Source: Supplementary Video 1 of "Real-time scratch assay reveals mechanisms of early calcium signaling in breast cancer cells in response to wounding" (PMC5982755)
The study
The authors grow human breast cell lines as confluent monolayers, stimulate them mechanically by touching a single cell or scratching the layer with a motor-controlled glass pipette, image calcium live on a confocal microscope, and test what calcium sources and extracellular signals do in any response.

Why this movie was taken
It is the single-cell touch test that precedes the scratch assays. MCF-7 breast cancer cells, with no drug described, were loaded with Fluo-4, a cytosolic dye that gets brighter when calcium rises. Left panel: Fluo-4 (green). Right panel: simultaneous transmitted-light (DIC) view of the same field; the large dark tapered object is the glass pipette, fire-polished to a blunt, rounded tip about 60 µm wide. The pipette was brought down until it contacted a cell, then retracted for the rest of the recording. Frames are 2 s apart; the printed clock runs from 00:00 to 06:40 (min:s, although labelled "sec"). Scale bars 200 µm.

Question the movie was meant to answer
Does intracellular calcium change when a cell in the monolayer is touched, and if so in which cells, when and for how long?

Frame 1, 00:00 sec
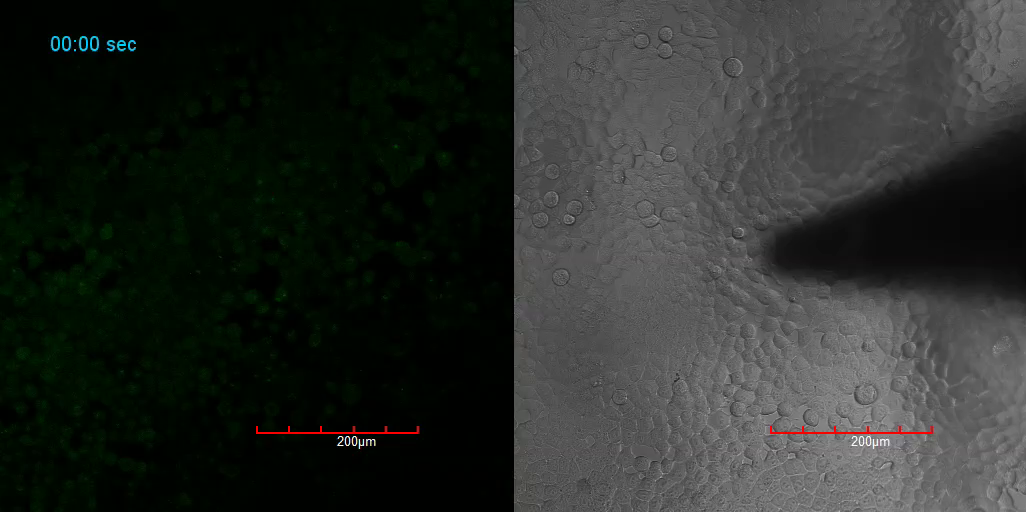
The system is a confluent sheet of MCF-7 cells, an epithelial breast cancer line that holds its neighbours through E-cadherin junctions. Such cells keep cytosolic calcium near 100 nM, thousands of times below the medium, because pumps in the plasma membrane and endoplasmic reticulum constantly clear it. That gradient lets a brief opening of membrane channels, a membrane tear, or IP3-triggered release from the reticulum raise calcium within seconds. In other epithelia a poked cell can also recruit its neighbours, by passing small messengers through gap junctions or releasing ATP onto purinergic receptors. The touch tests whether these cells sense local force at all, and whether the response stays private or is shared.

For now the sheet is at rest. Fluo-4 is uniformly faint, with a few slightly brighter cells that probably reflect uneven dye loading or modest differences in resting calcium, and no group of cells near the pipette stands out. The transmitted view shows tightly packed polygonal cells, domed in places, with scattered rounded cells that may be dividing or loosely attached. The pipette's blurred outline suggests that its tip still hovers above the cells, and nothing indicates contact yet. Darker Fluo-4 patches may be cells outside the confocal plane, so they need not mean lower calcium.

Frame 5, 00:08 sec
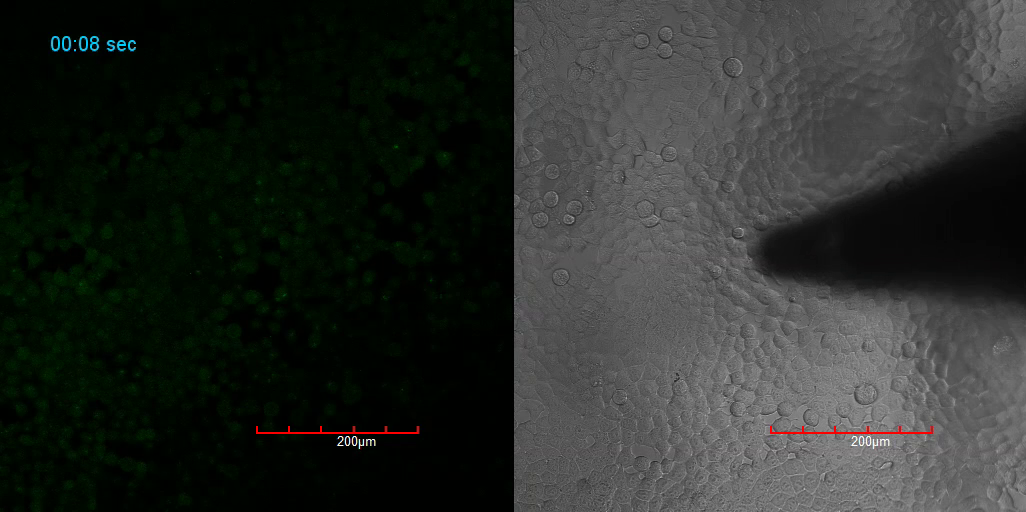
The sheet is still at calcium rest: no cell or cluster near the pipette tip has raised its Fluo-4 signal over these 8 s. The pipette is still approaching. Its tip has advanced by roughly a cell's width and its edge has sharpened, so it is probably coming down toward the cells' focal plane. The visible neighbours keep their shapes and positions, with no sign of indentation or dragging, although the pipette's shadow hides whatever lies directly beneath it.

Individual cells look slightly crisper in Fluo-4, but this happens across the field, far from the tip as well, so a small focus shift explains it better than a calcium rise.

The quiet is a useful control. A pipette moving through the medium must stir it a little, yet that disturbance has not detectably opened calcium entry or triggered store release. If a response follows, direct contact becomes the likelier trigger.

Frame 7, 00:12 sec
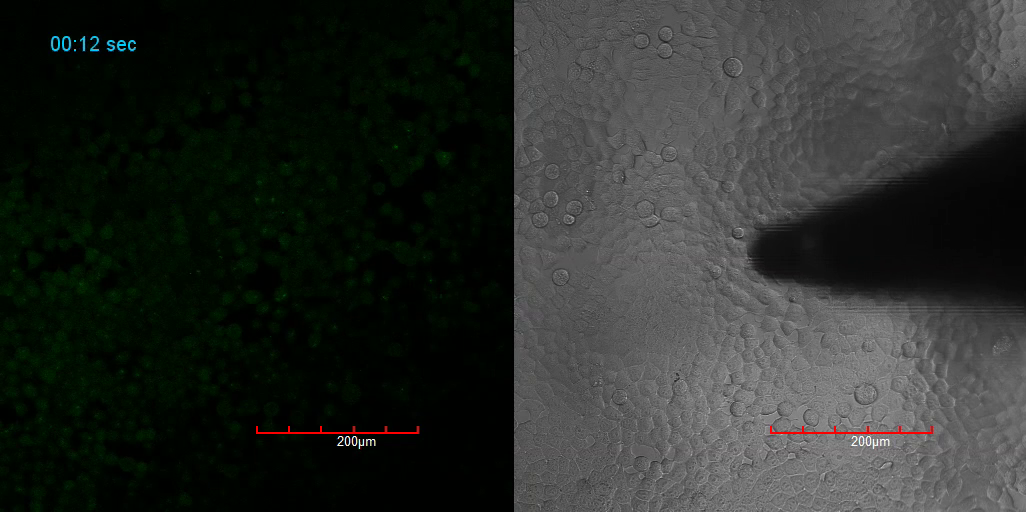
The monolayer stays at calcium rest even though the pipette is now moving harder just above it. Fluo-4 around the tip and across the sheet is no brighter than 4 s ago, and the neighbouring cells keep their outlines, with none visibly dragged or dented. The tip has crept forward by less than a cell's width, and its edge is torn into streaks while the cells stay sharp. The glass was therefore jerking or vibrating during the line scan, probably from the motor's steps.

Opening of stretch-activated channels or a membrane tear would let calcium in within milliseconds, and IP3-driven release usually follows within a second or so. Silence therefore suggests that the glass has not yet pressed on a cell, although very light contact, or contact made late in this scan, cannot be excluded. Any fluid shear from the shaking tip has also stayed below what these cells detectably respond to, extending the earlier control.

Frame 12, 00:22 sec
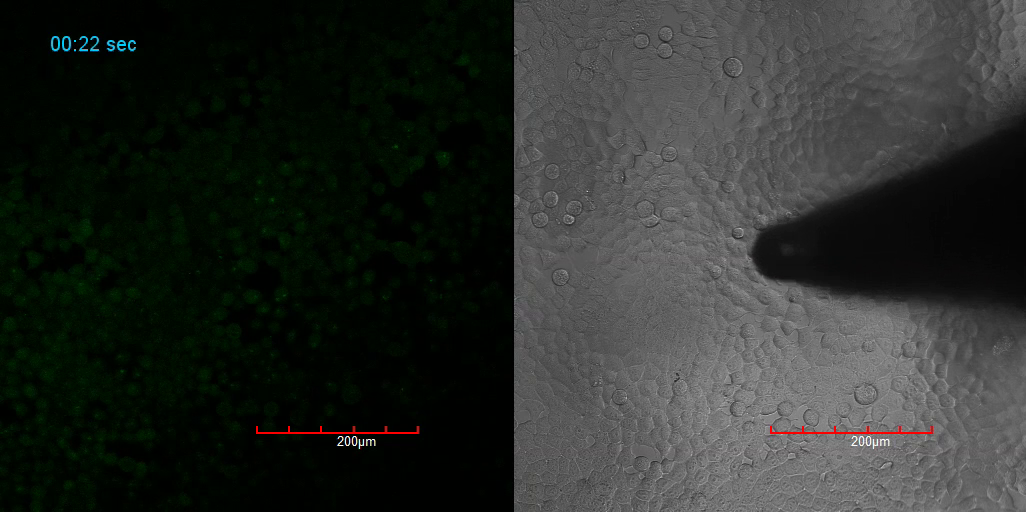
The monolayer is still at calcium rest after another 10 s of repeated pipette movement. Fluo-4 shows no rise in the cells around the tip, and nothing spreads outward from there. A few small points elsewhere look slightly crisper, but they were already present and change no more than ordinary frame-to-frame flicker.

The pipette advances little sideways, yet its rounded end becomes sharper and its shaking comes in bursts before it is steady again. Most of its motion is therefore probably downward, in motor steps, bringing the glass nearer the cells' focal plane. The cells bordering it keep their outlines and contacts, so no force is visibly reaching them through the junctions.

The silence now spans several bursts, which strengthens the case that vibration and stirred medium alone do not detectably trigger these cells. Any force on a cell hidden under the glass has either not begun or is below its response threshold; the images cannot separate these.

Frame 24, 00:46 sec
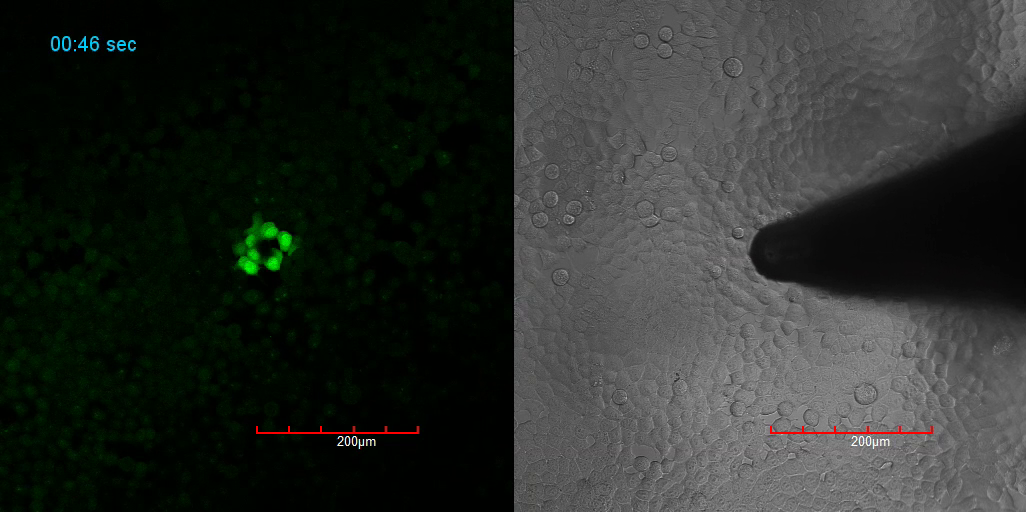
Touch has now triggered a calcium rise, and it begins in very few cells. All cells are still dim at 00:42. At 00:44 two adjoining cells beneath the tip flare in Fluo-4, and by 00:46 roughly six to eight cells form a ring 65–75 µm across, close to the tip's 60 µm width. The rest of the sheet stays at rest.

The small ring-shaped mark inside the glass, probably its bore, crept about 25 µm toward the tip between 00:22 and 00:44 and then stopped. The pipette was therefore probably still descending, and made contact, just as the first cells flared. No cell visible beside it is dragged.

Fast entry through stretch-activated channels or small membrane tears could explain the first rise, as could IP3-driven store release. The blunt tip may have pressed several cells slightly in turn, or the first two may have recruited the others; 2 s sampling cannot separate these. The dark centre is a patch that was already dim before contact, so it need not be a crushed cell.

Fluo-4 is clearly readable under the glass, so the earlier silence probably included the cells beneath it.

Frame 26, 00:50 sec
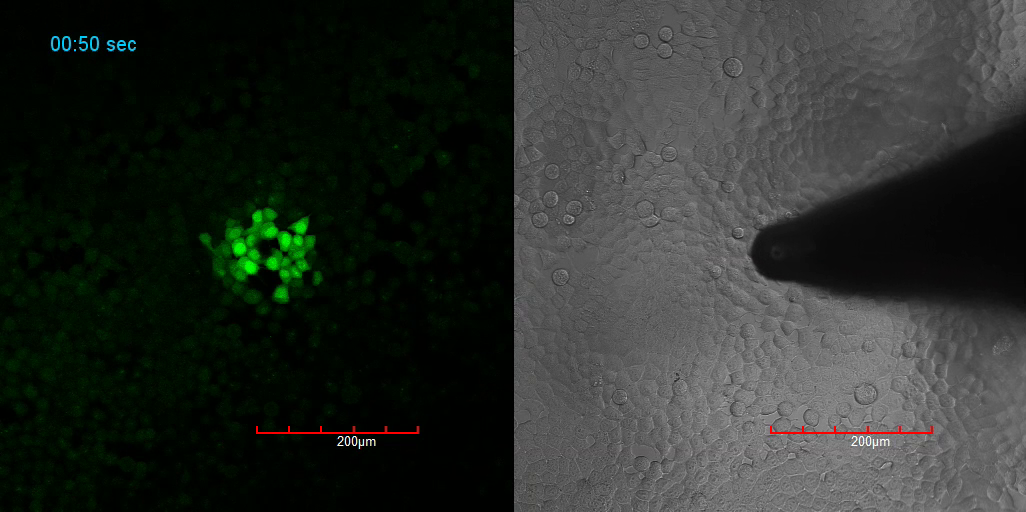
The response is now spreading from cell to cell, and it does so after the glass has apparently lifted. The bore mark inside the tip, which had stopped closest to the tip at 00:44–00:46, springs back about 10 µm by 00:48, to where it sat at 00:30 when every cell was silent. Contact therefore probably lasted only a few seconds, as the protocol intends.

The responding patch has grown from 65–75 to roughly 125 µm across in 4 s, adding about one row of cells every 2 s, so the front moves outward at about 7 µm/s. Cells now respond some 25–40 µm beyond the tip's edge, and their neighbours show no dragging. Recruitment without visible pressing points to a signal passed between cells, and the fringe at 00:46 was probably its start.

The first cells stay bright while new ones join, dimmer toward the rim, as expected if they are still rising or receive a weaker signal. The speed fits waves seen in other epithelia, whether carried by IP3 through gap junctions or by released ATP. A cell beyond a persistently dark gap has flared, which hints at an extracellular messenger, but a route around the gap is possible.

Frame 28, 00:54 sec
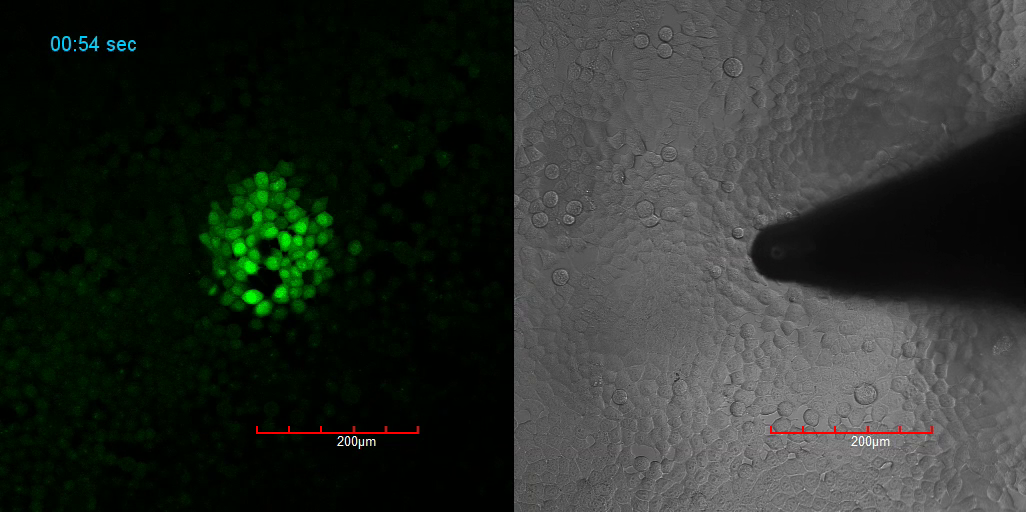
The sheet is still passing the calcium rise outward, but unevenly, even though the pipette stays still. The responding patch has roughly doubled in cell number, to about 190 by 165 µm. On one flank of the pipette the front ran at about 10 µm/s. Ahead of the tip, cells mostly filled in behind one that had already flared, so the single speed I gave at 00:50 was an average. Cell packing, sensitivity or local flow could explain this bias.

A rim cell that was dim at 00:50 is now among the brightest, so at least some rim dimness was a rise in progress, though others remain weak. Most first responders are still high and a few have begun to fade.

Toward the pipette shaft, a lone cell now responds across a gap of silent or out-of-focus cells. A diffusing messenger such as ATP would do this readily, which adds modest support for an extracellular route without excluding gap junctions.

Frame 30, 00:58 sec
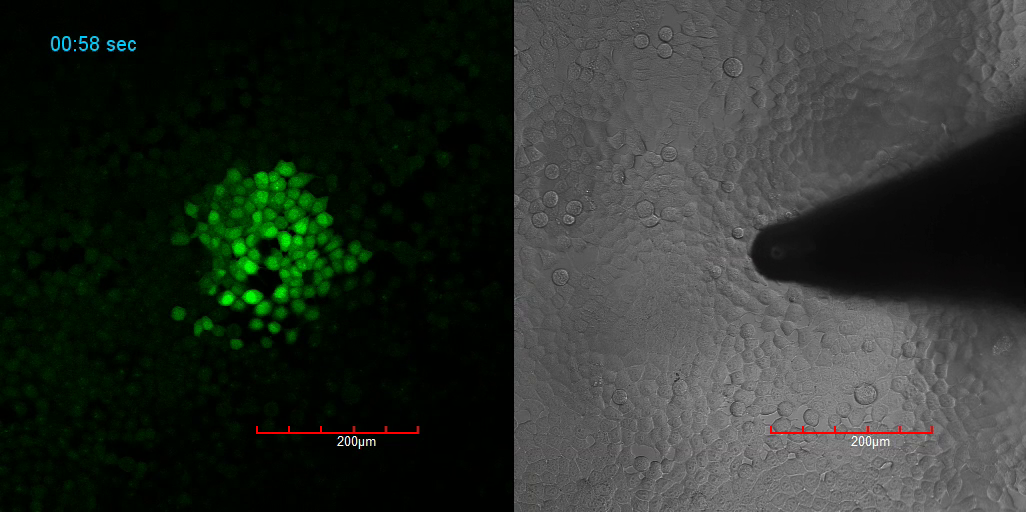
The sheet is still recruiting cells, now more patchily. Counting outlying cells, the responding area spans about 250 by 235 µm, while the pipette and the cells beside it stay in place. The leading cells advanced at roughly 9 µm/s ahead of the tip and on the flank that lagged before. On the opposite flank the outermost cells mainly brightened, so the front there has nearly paused.

The lone cell toward the shaft is now joined to the patch by cells that responded after it. They were therefore late, not unresponsive or out of focus. Diagonally ahead of the tip, several cells flared up to about 40 µm beyond the main patch, with dim cells between. Skipping followed by infilling is awkward for strict cell-to-cell relay and fits a diffusing messenger, probably ATP, meeting cells of unequal sensitivity. Gap junctions could still contribute.

Many early responders stay high, but several fade modestly, probably as pumps begin to outpace calcium entry or release.

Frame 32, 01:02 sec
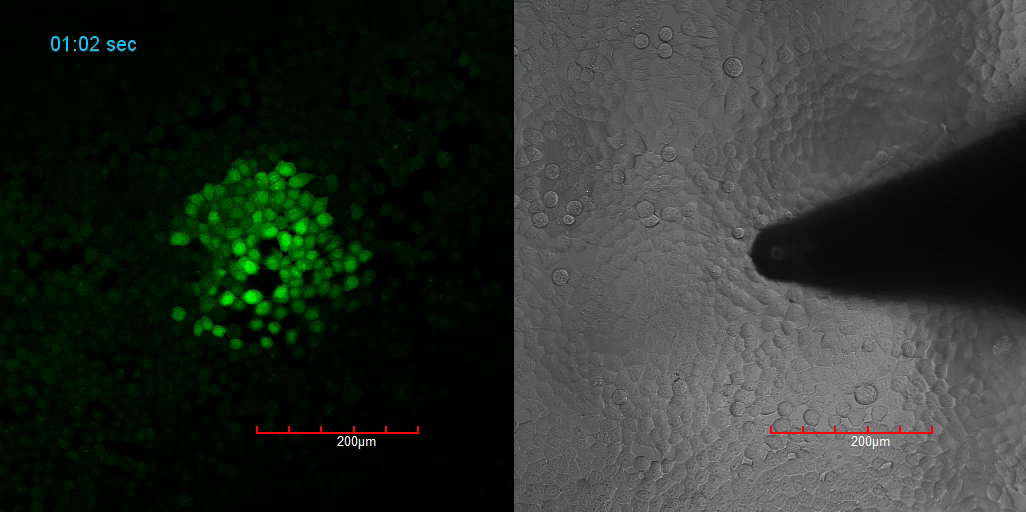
The calcium wave is losing momentum. The responding area still spans only about 250 by 240 µm, against roughly 9 µm/s of advance on its faster sides before. Recruitment is now mostly at or just behind the existing edge: on the flank diagonally ahead of the tip, rim cells brighten and fill in by about one cell's width, and a few cells join on the shaft side. This slowing fits a messenger diluting or being degraded as it spreads from a limited source; a fully self-renewing relay should hold its speed. It does not separate ATP outside the cells from IP3 passing through gap junctions.

On the opposite flank, a dim cell beside the outlying responders flares within 2 s, yet its neighbour stays dim, so sensitivity probably differs even between adjacent cells.

Earlier responders fade further in places, while several cells beside the dark gaps near the tip stay brightest, perhaps through a stronger stimulus or continued calcium entry. The pipette has not visibly moved.

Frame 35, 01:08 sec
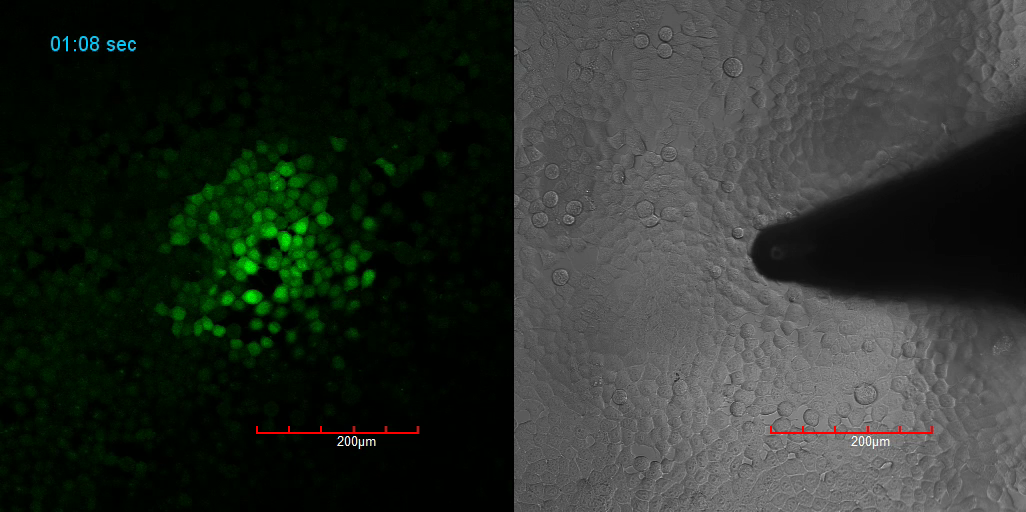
The wave is still reaching new cells while the first wave of responders recovers. Most sides gain only about one cell's width in 6 s, roughly 2–3 µm/s, and the newcomers are mostly dim, as expected if a dilute messenger only just crosses threshold.

Beside the pipette shaft, though, a few isolated cells flare by 01:06, including an elongated pair about 180 µm from the tip and some 60 µm beyond the nearest clear responder, with dim cells between. This is hard for a strict gap-junction relay and fits extracellular ATP reaching especially sensitive cells, although faint relays through the dim cells or spontaneous activity remain possible. So the stall I described at 01:02 was not the end of the spread.

Ahead of the tip, cells recruited earlier have dimmed broadly, probably as pumps clear calcium faster than it arrives. Several cells around the dark gaps stay brightest, suggesting a stronger stimulus or continuing entry there. The pipette has not visibly moved.

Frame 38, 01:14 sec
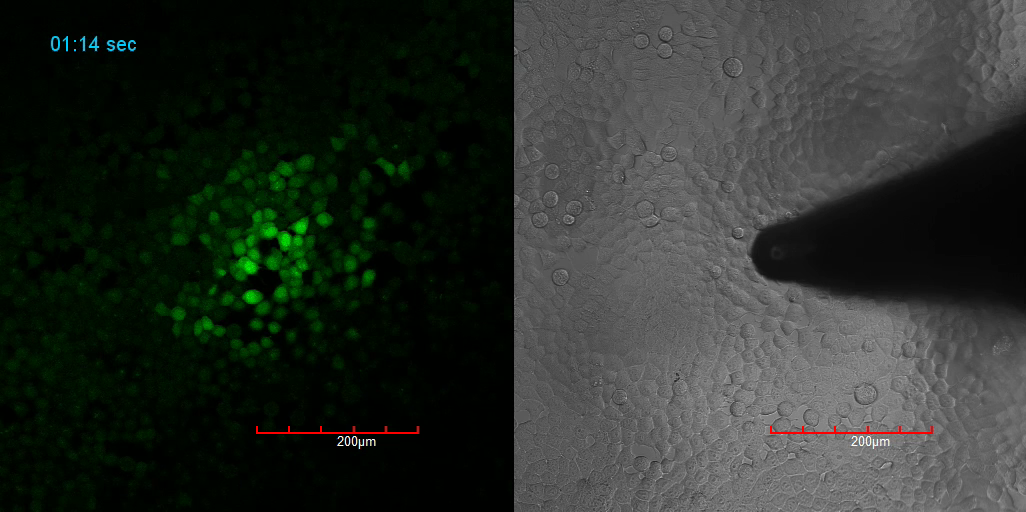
The sheet is now mostly recovering, while a few cells on one side still carry the rise outward. Cells ahead of the tip and on the flank diagonally beyond it, bright at 01:08, fade broadly over these 6 s, so many of their transients last only about 10–20 s. That suggests a brief stimulus, after which pumps in the plasma membrane and reticulum restore resting calcium.

Recovery does not simply follow recruitment order. Several cells around the dark gaps, among the earliest to respond, remain brightest, whereas many later recruits have dimmed. Longer messenger exposure near the source or membrane damage could sustain them. Continued force is unlikely, because the glass has stayed in its lifted position since 00:48.

Along the shaft, a cell beside the elongated pair flares between 01:12 and 01:14, about 200 µm from the tip, and a few cells nearby brighten weakly. Other edges barely advance. Because this newcomer adjoins earlier responders, gap junctions could have recruited it as readily as ATP.

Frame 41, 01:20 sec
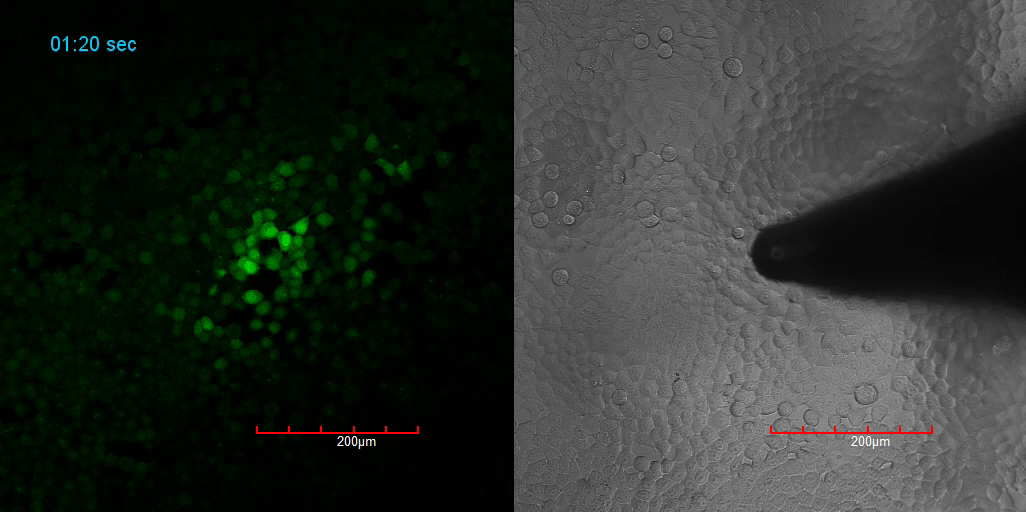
The response is now contracting toward the touched site: outlying cells restore resting calcium while the centre stays high. Ahead of the tip and on the flank diagonally beyond it, cells sink close to background over these 6 s. The cluster around the dark gaps, including some of the earliest responders, dims only slightly in the same time, about 30 s after contact. Duration therefore broadly falls with distance, as expected if cells near the source receive more messenger, or if small membrane wounds or store-operated channels keep calcium entering there. Lasting pressure is an unlikely cause, since the glass appears to have lifted by 00:48. Large unsealed tears are less likely in the cells that stay bright, because they would probably have leaked their Fluo-4.

Recruitment has nearly ended. One cell near the elongated pair, about 190 µm from the tip, rises by 01:16, brightens further and stays up, while neighbours recruited earlier fade. It fills in territory already reached rather than extending it, consistent with a weak late messenger and unequal sensitivity, though it cannot distinguish ATP from gap-junction transfer.

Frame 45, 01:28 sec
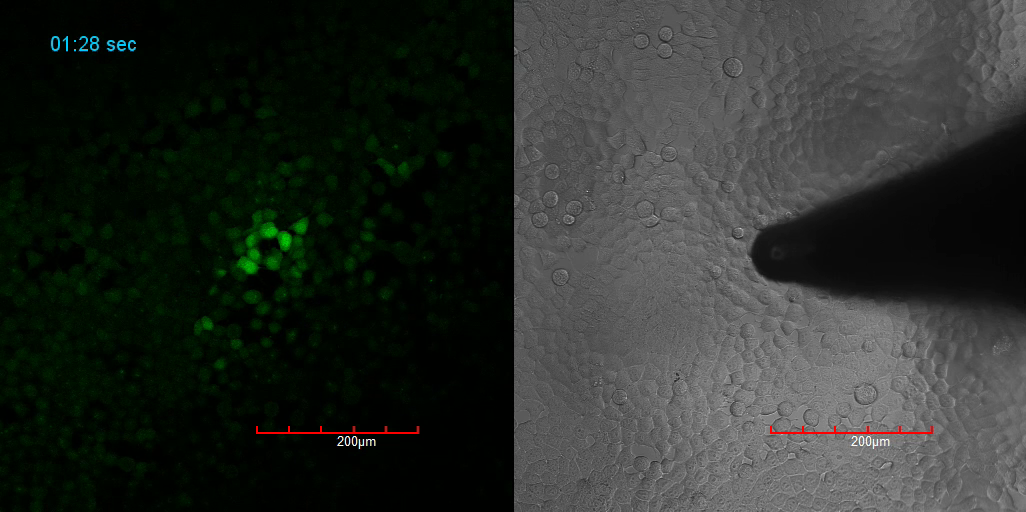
The sheet has almost stopped recruiting cells, and its response is separating into a brief outer transient and a sustained core. One last weak recruit appears on the flank where the front first ran fastest: a cell about 165 µm from the touched site roughly doubles its Fluo-4 between 01:20 and 01:28, and a cell on the shaft side creeps up too. Elsewhere outside the centre Fluo-4 falls steadily, so calcium clearance now dominates.

About six to eight cells around the central dark gap stay bright or fade only slightly, roughly 40 s after contact. They span about 70–85 µm, close to the tip's width and the ring that flared first, so the longest responses largely coincide with the pressed zone. Cells just beyond them, including a bright one across the second gap, dim clearly.

This steep boundary favours something the touch left behind in these cells, perhaps slow repair of small tears or store-operated entry, over a messenger gradient alone. Force itself is probably gone, because the glass has stayed at its lifted position since 00:48. A fading pair on the flank remains an exception.

